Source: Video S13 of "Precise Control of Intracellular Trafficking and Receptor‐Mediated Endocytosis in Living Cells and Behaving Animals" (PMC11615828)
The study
The authors build a tool in which two protein domains, one on a chosen vesicle type and one on the cytoskeleton, bind each other when a chemical or blue light is given. They use it to study vesicle transport in living cells.

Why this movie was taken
It tests the tool with a plant-hormone dimerizer instead of rapamycin. A COS7 cell co-expresses EMTB-CFP-mGID1 (on microtubules, not shown) and LAMP3-mNeon-GAIs (green, lysosome marker). GA3-AM (100 µM), an engineered gibberellin that makes mGID1 and GAIs bind, is added; the time of addition is not given in the caption. Top left: the cell; top right: computed vesicle tracks, blank at the start; bottom: enlargements of the boxed area. Track colours probably code mean speed, but no key is visible in the frames supplied. The printed clock runs 0 to 300 s; the caption says 2.5 s intervals, though 151 frames suggest about 2 s. Scale bar 10 µm, probably the upper one; the lower bar's length is not stated.

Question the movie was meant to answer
Does the motion of the labelled vesicles differ before and after GA3-AM, and if so, how and when?

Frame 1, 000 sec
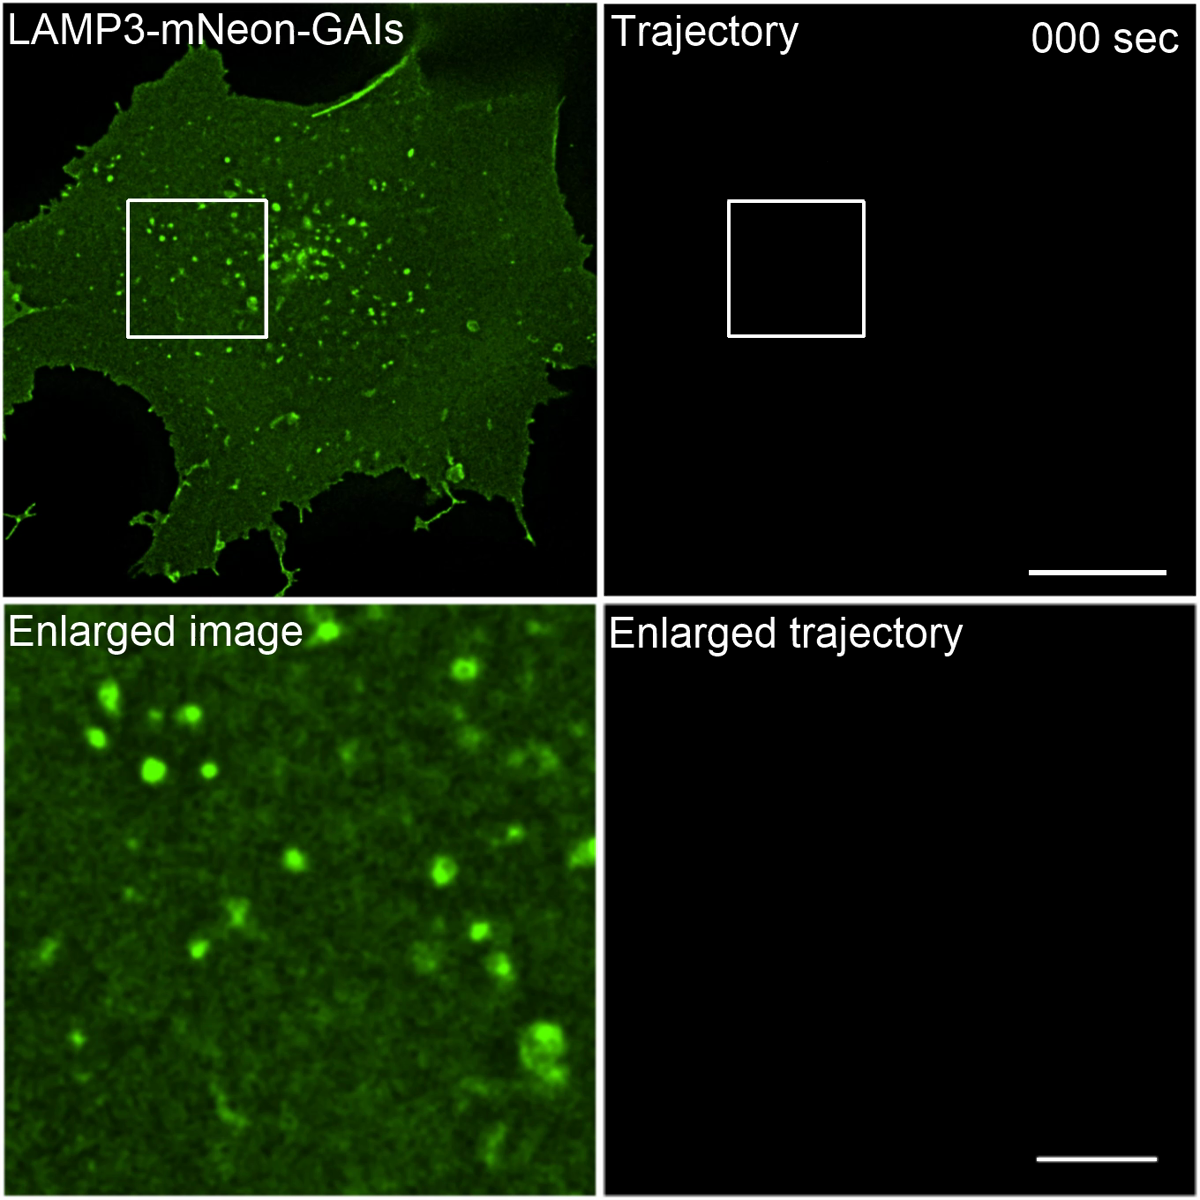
This COS7 cell carries lysosomes and late endosomes whose membranes display LAMP3-mNeon-GAIs, with the GAIs domain presumably facing the cytosol. In mammalian cells generally, kinesins carry such organelles along microtubules toward the periphery and dynein carries them back toward the centrosome, with pauses and short-range jiggling between runs. The partner, mGID1, sits on the microtubules through the microtubule-binding domain EMTB, unseen here. GA3-AM should cross the plasma membrane and be trimmed by esterases to active GA3, which lets mGID1 grip GAIs. Many such links could tether a lysosome to its own track and hold it against its motors, so the experiment asks whether transport stops, and how fast.

At time zero the labelled organelles are spread through the cytoplasm and densest in a central cluster, probably near the microtubule-organizing centre, so nothing suggests gross disruption of the population. Most are compact puncta; a few are larger with a dimmer interior, as expected for a membrane protein around a lumen. LAMP3 also outlines the cell edge and thin peripheral processes, so some probably resides in the plasma membrane. With no tracks yet, one frame cannot show whether these organelles are moving, nor whether GA3-AM is present.

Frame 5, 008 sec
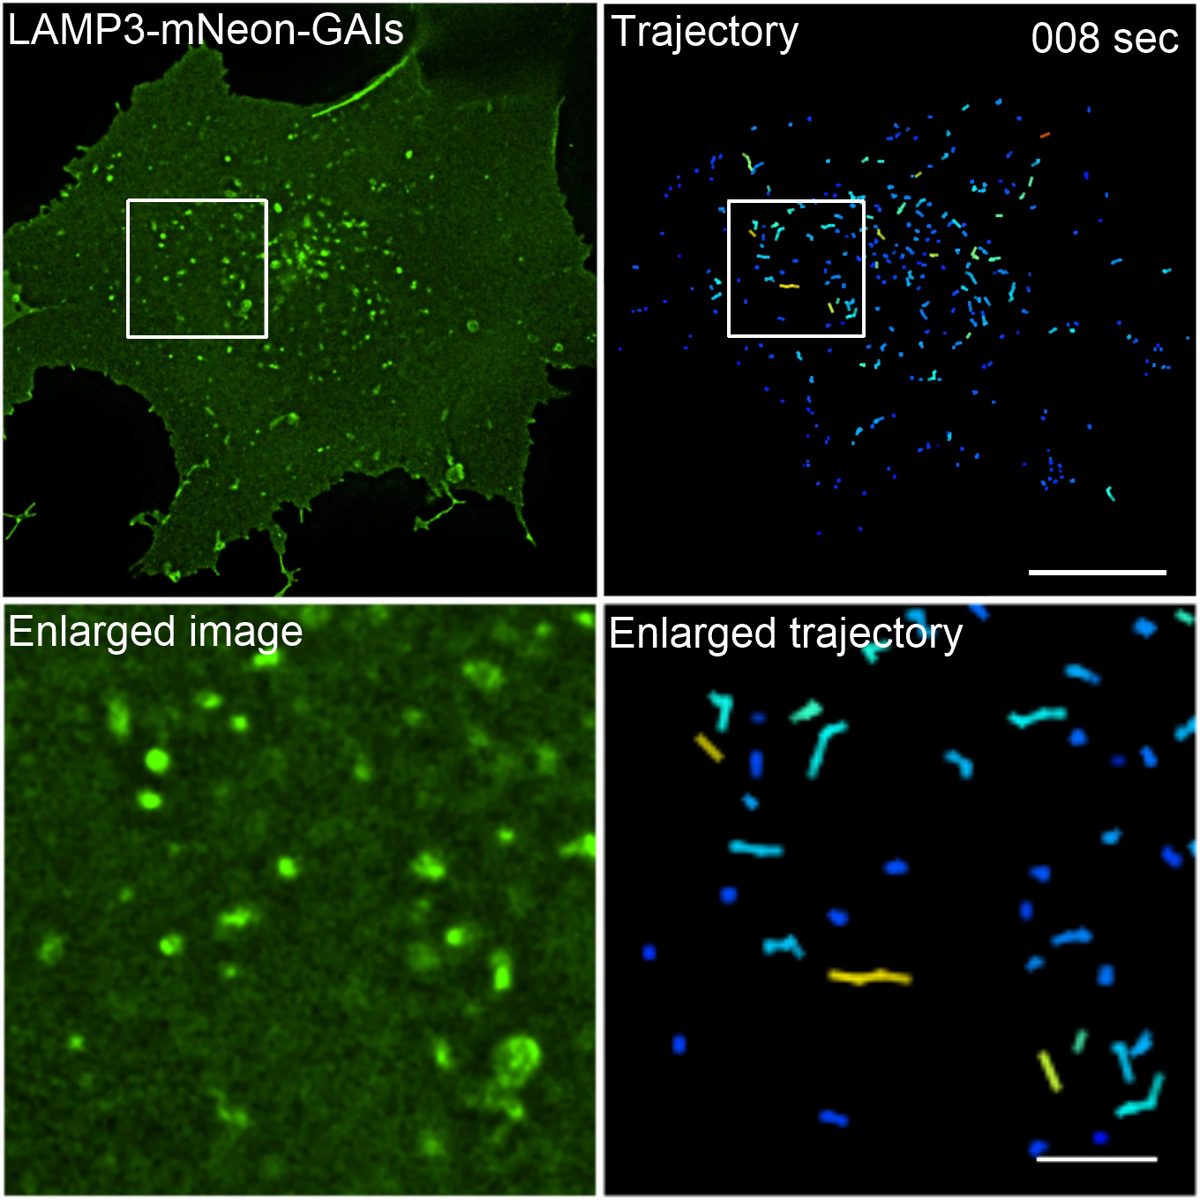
Motor-driven transport is running in this cell, alongside many lysosomes that barely move, so the population is not globally tethered. In the enlarged region, one faint, small organelle lays down a nearly straight track that lengthens with each step from 4 to 8 s, away from the central cluster. If the upper bar is 10 µm, it covers about 1.4 µm in 6 s, roughly 0.2 µm/s. That sustained direction fits kinesin hauling, probably, although neither the motor nor the microtubule is visible. Elsewhere, organelles change heading within seconds. A large, dim-centred one also shifts by about half a micrometre, so size alone does not pin it.

Many others, especially in the outer cytoplasm, leave only dots or short, kinked paths, as expected from pausing, confined jiggling or brief motor engagement. Tracks accumulate, so their spread does not mean transport is speeding up. This resembles a mobile baseline, but GA3-AM could already be present with too few links formed to halt movement.

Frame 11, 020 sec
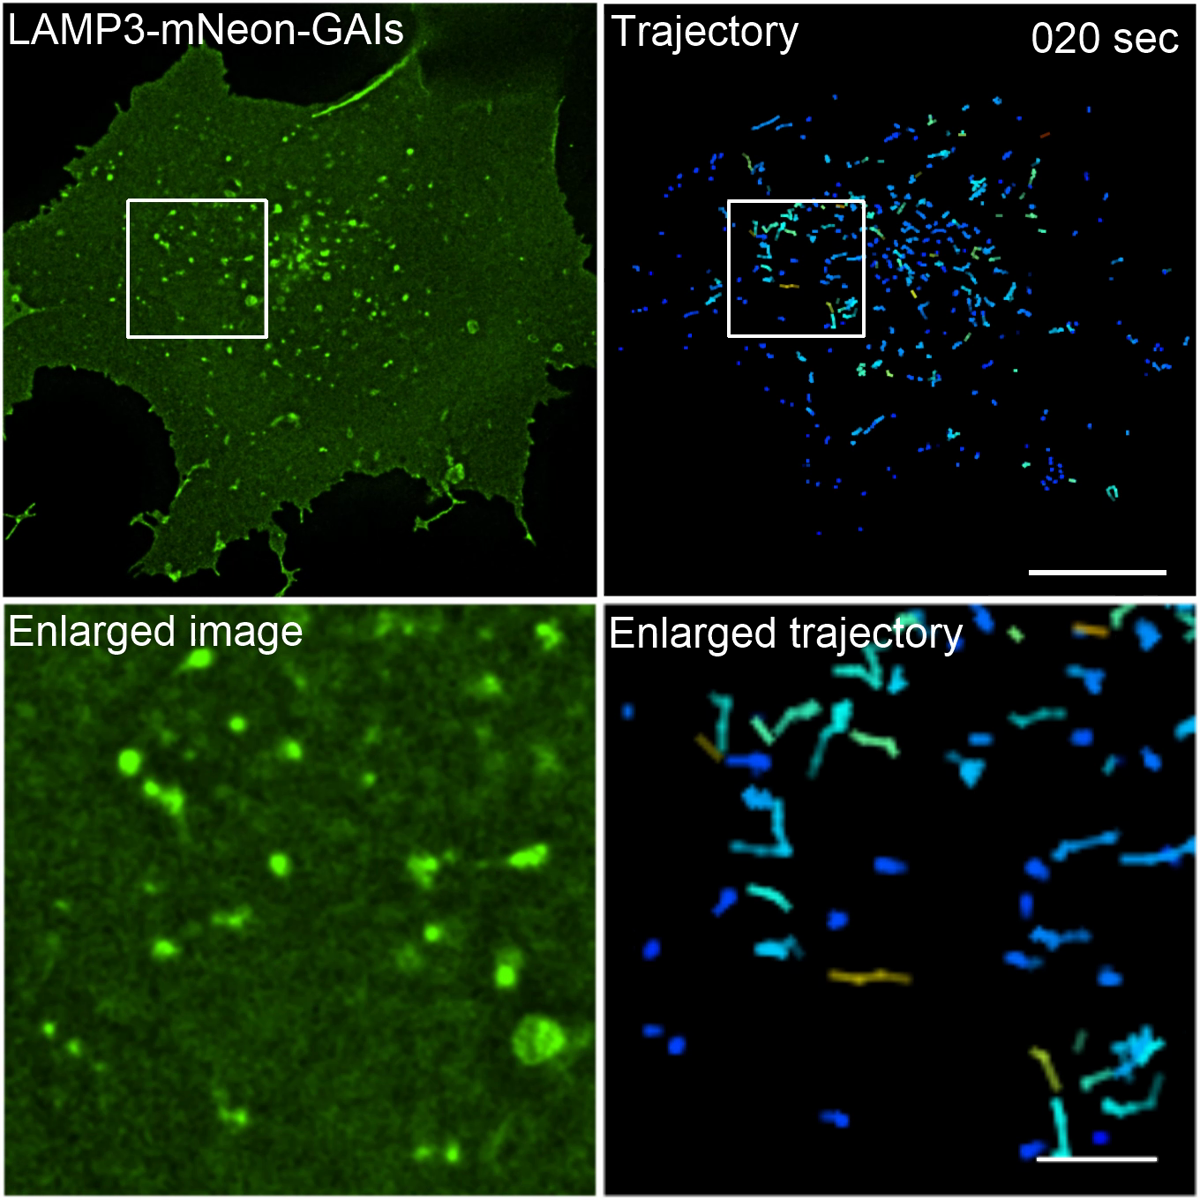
Lysosomes are still switching between pausing and directed travel, so microtubule transport remains available and nothing yet suggests a population-wide tether. The faint organelle that was running outward speeds up to nearly 0.6 µm/s between 8 and 12 s, reaches a stationary lysosome by 14 s and sits beside it as a separate body from 16 s. Kinesin probably carried it, and the meeting is contact rather than fusion. Its drawn track stops at 8 s because tracking lost it, not because it was held.

At the enlarged region's edge facing the central cluster, a bright organelle holds nearly still until about 14 s, then moves outward at roughly 0.15 µm/s through 20 s. By the end it has a thin extension on its leading side, which fits a motor pulling membrane into a tubule along a microtubule.

Elsewhere, an elongated lysosome travels inward to a compact one by 12 s. The two look like one body at 14 s, stretch at 16 s and are two again by 18–20 s, favouring brief docking or overlap over fission. The large, dim-centred organelle drifts about another half micrometre. New runs beginning argue against strong GAIs–mGID1 anchoring so far.

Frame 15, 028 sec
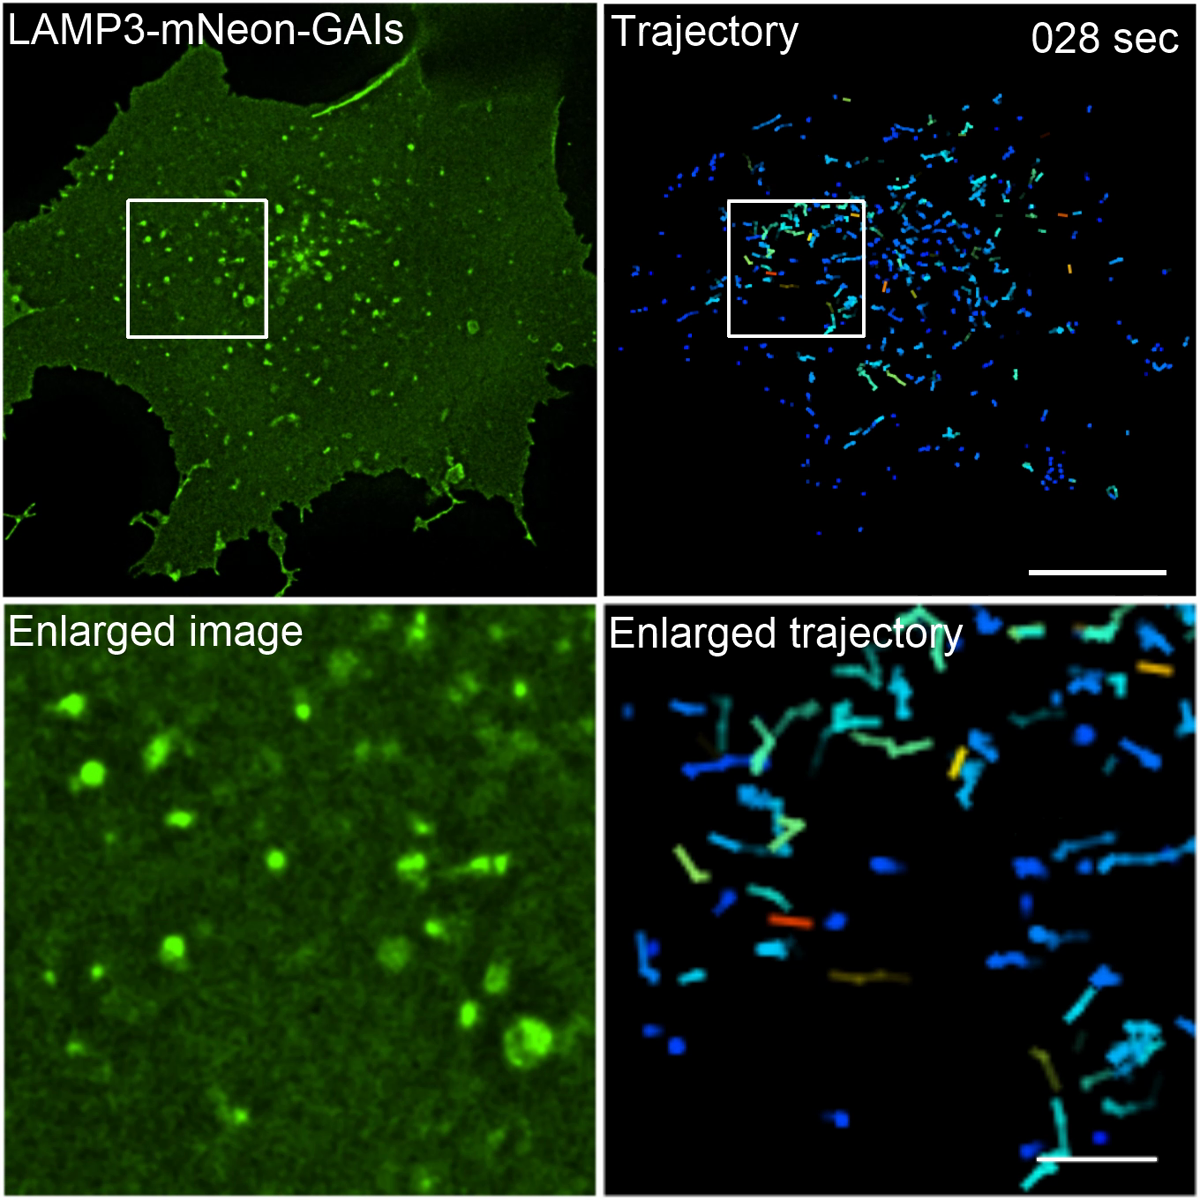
Motors are still moving lysosomes in steps and bringing them into contact, so the population remains untethered. A small, elongated organelle drifts slowly until 24 s, then moves about 0.75 µm outward in one 2 s step to touch a brighter lysosome; by 28 s the two look like one body. This could be docking, brief or full fusion, or overlap in projection.

Separation also occurs. One member of the pair that resolved earlier slides past its neighbour and, if identities hold, steps about 1 µm away between 24 and 26 s, then shifts slightly back. Near the large, dim-centred organelle, a bright lysosome pulls away from a dimmer partner at about 0.1 µm/s.

The extended lysosome stalls after 24 s and its body becomes beaded, as if constricting or overlapping others. Its halt alone does not imply GAIs–mGID1 tethering while neighbours move. Ended tracks fade, so the map favours recent movement.

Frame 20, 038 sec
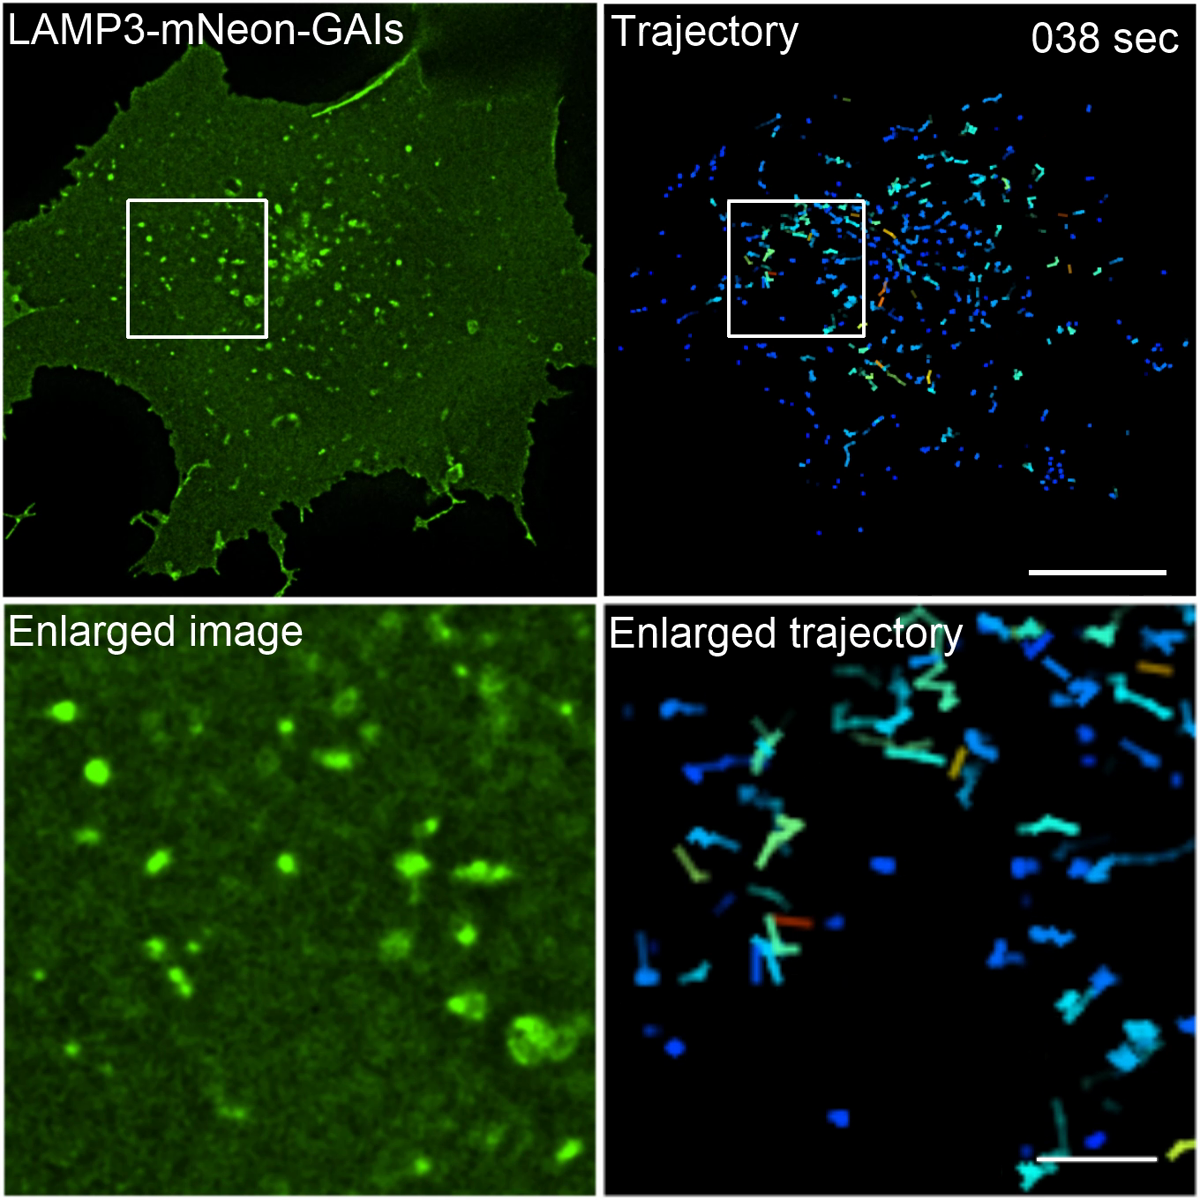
Lysosomes are still running, meeting and parting, so 38 s still shows no population-wide GAIs–mGID1 tether. In the enlarged region, an elongated organelle makes the clearest inward run so far, covering about 3 µm toward the central cluster. Its fastest step is about 0.6 µm/s at 30–32 s, and it then slows. Dynein probably carries it, with the slowing perhaps due to pausing, opposing motors or crowding; one organelle slowing is weak evidence of tethering.

Nearby, the bright lysosome that the elongated organelle joined at 28 s lengthens by 32 s, as a small spot beside it disappears, probably into the same clump. It loosens into a cluster by 34 s and becomes three bodies by 38 s. Since about three organelles went in, regrouping and pulling apart explains this better than fission, which also argues against full fusion at 28 s. Farther out, a faint organelle already visible at 30 s brightens by 32 s, probably coming into focus.

The bright lysosome that left its dimmer partner near the large organelle is back against it by 38 s, so that separation was temporary. The large organelle and the beaded lysosome stay nearly in place while others move.

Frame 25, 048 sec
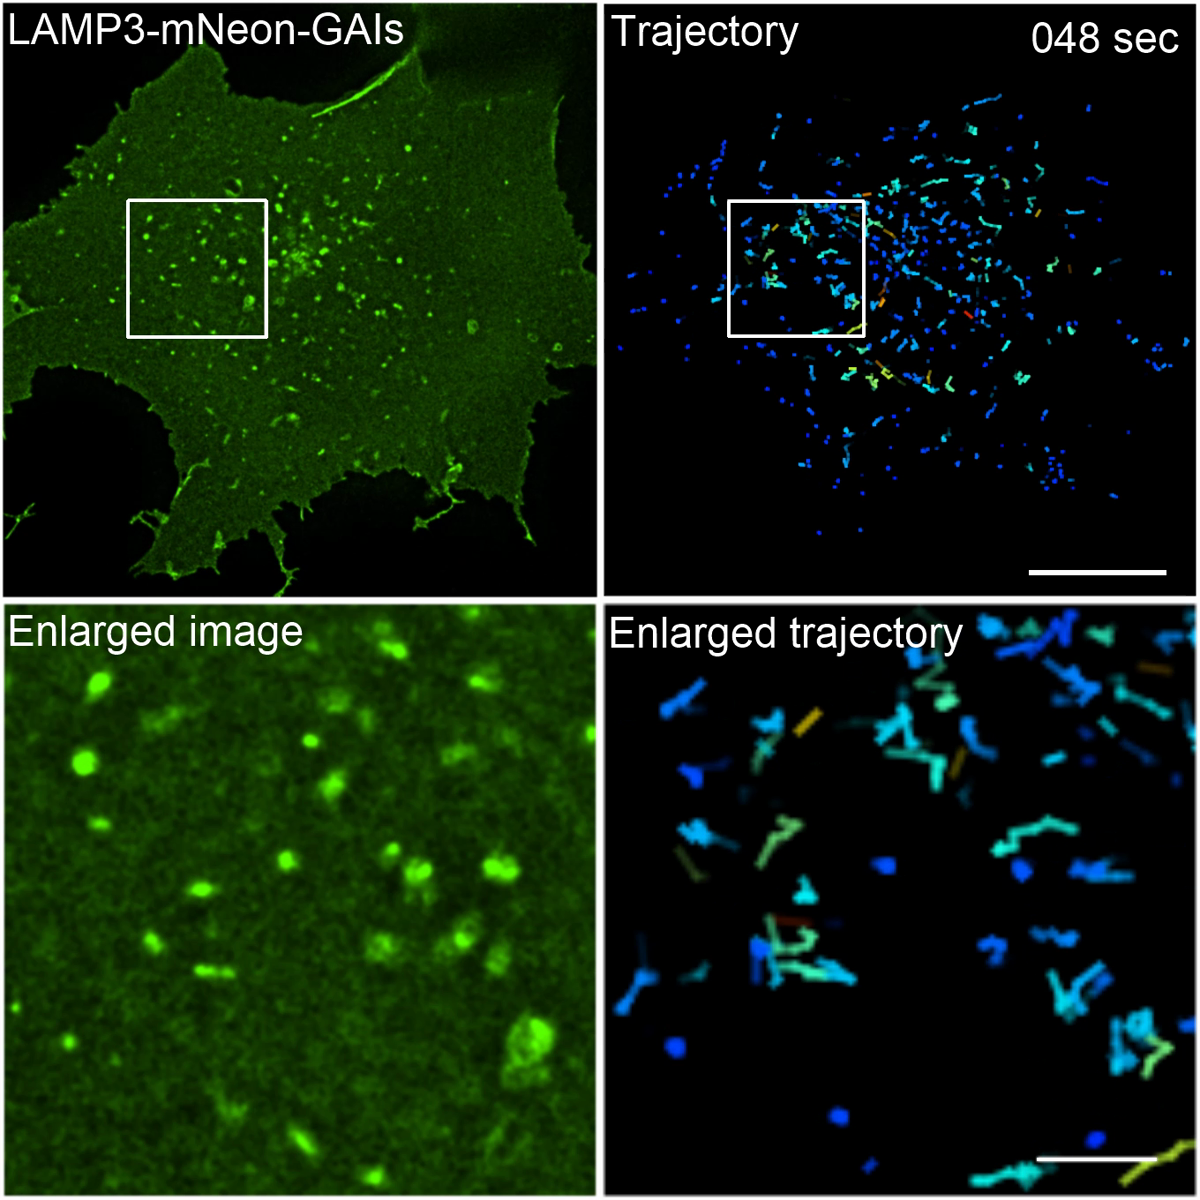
Motors and probably filament contacts are still repositioning lysosomes, so 48 s gives no sign of population-wide GAIs–mGID1 tethering. In the enlarged region, a bright lysosome moves about 1 µm inward between 38 and 42 s, fastest at first (roughly 0.4 µm/s), then nearly stops. This resembles a short dynein run ending in a pause; a tether could also stop it, but neighbours keep moving.

Beside it, a rod-shaped member of the earlier trio swings from steep to nearly flat by 44 s, slides inward, then slips back slightly by 48 s. Motors may be pulling its ends along different microtubules.

A dim organelle touching the large one shifts around its rim from 38 to 44 s, fitting loose contact rather than completed fusion. The beaded lysosome shortens to a compact two-lobed body, as if its extension retracted or overlapping organelles drew together; fission of that extension is not evident.

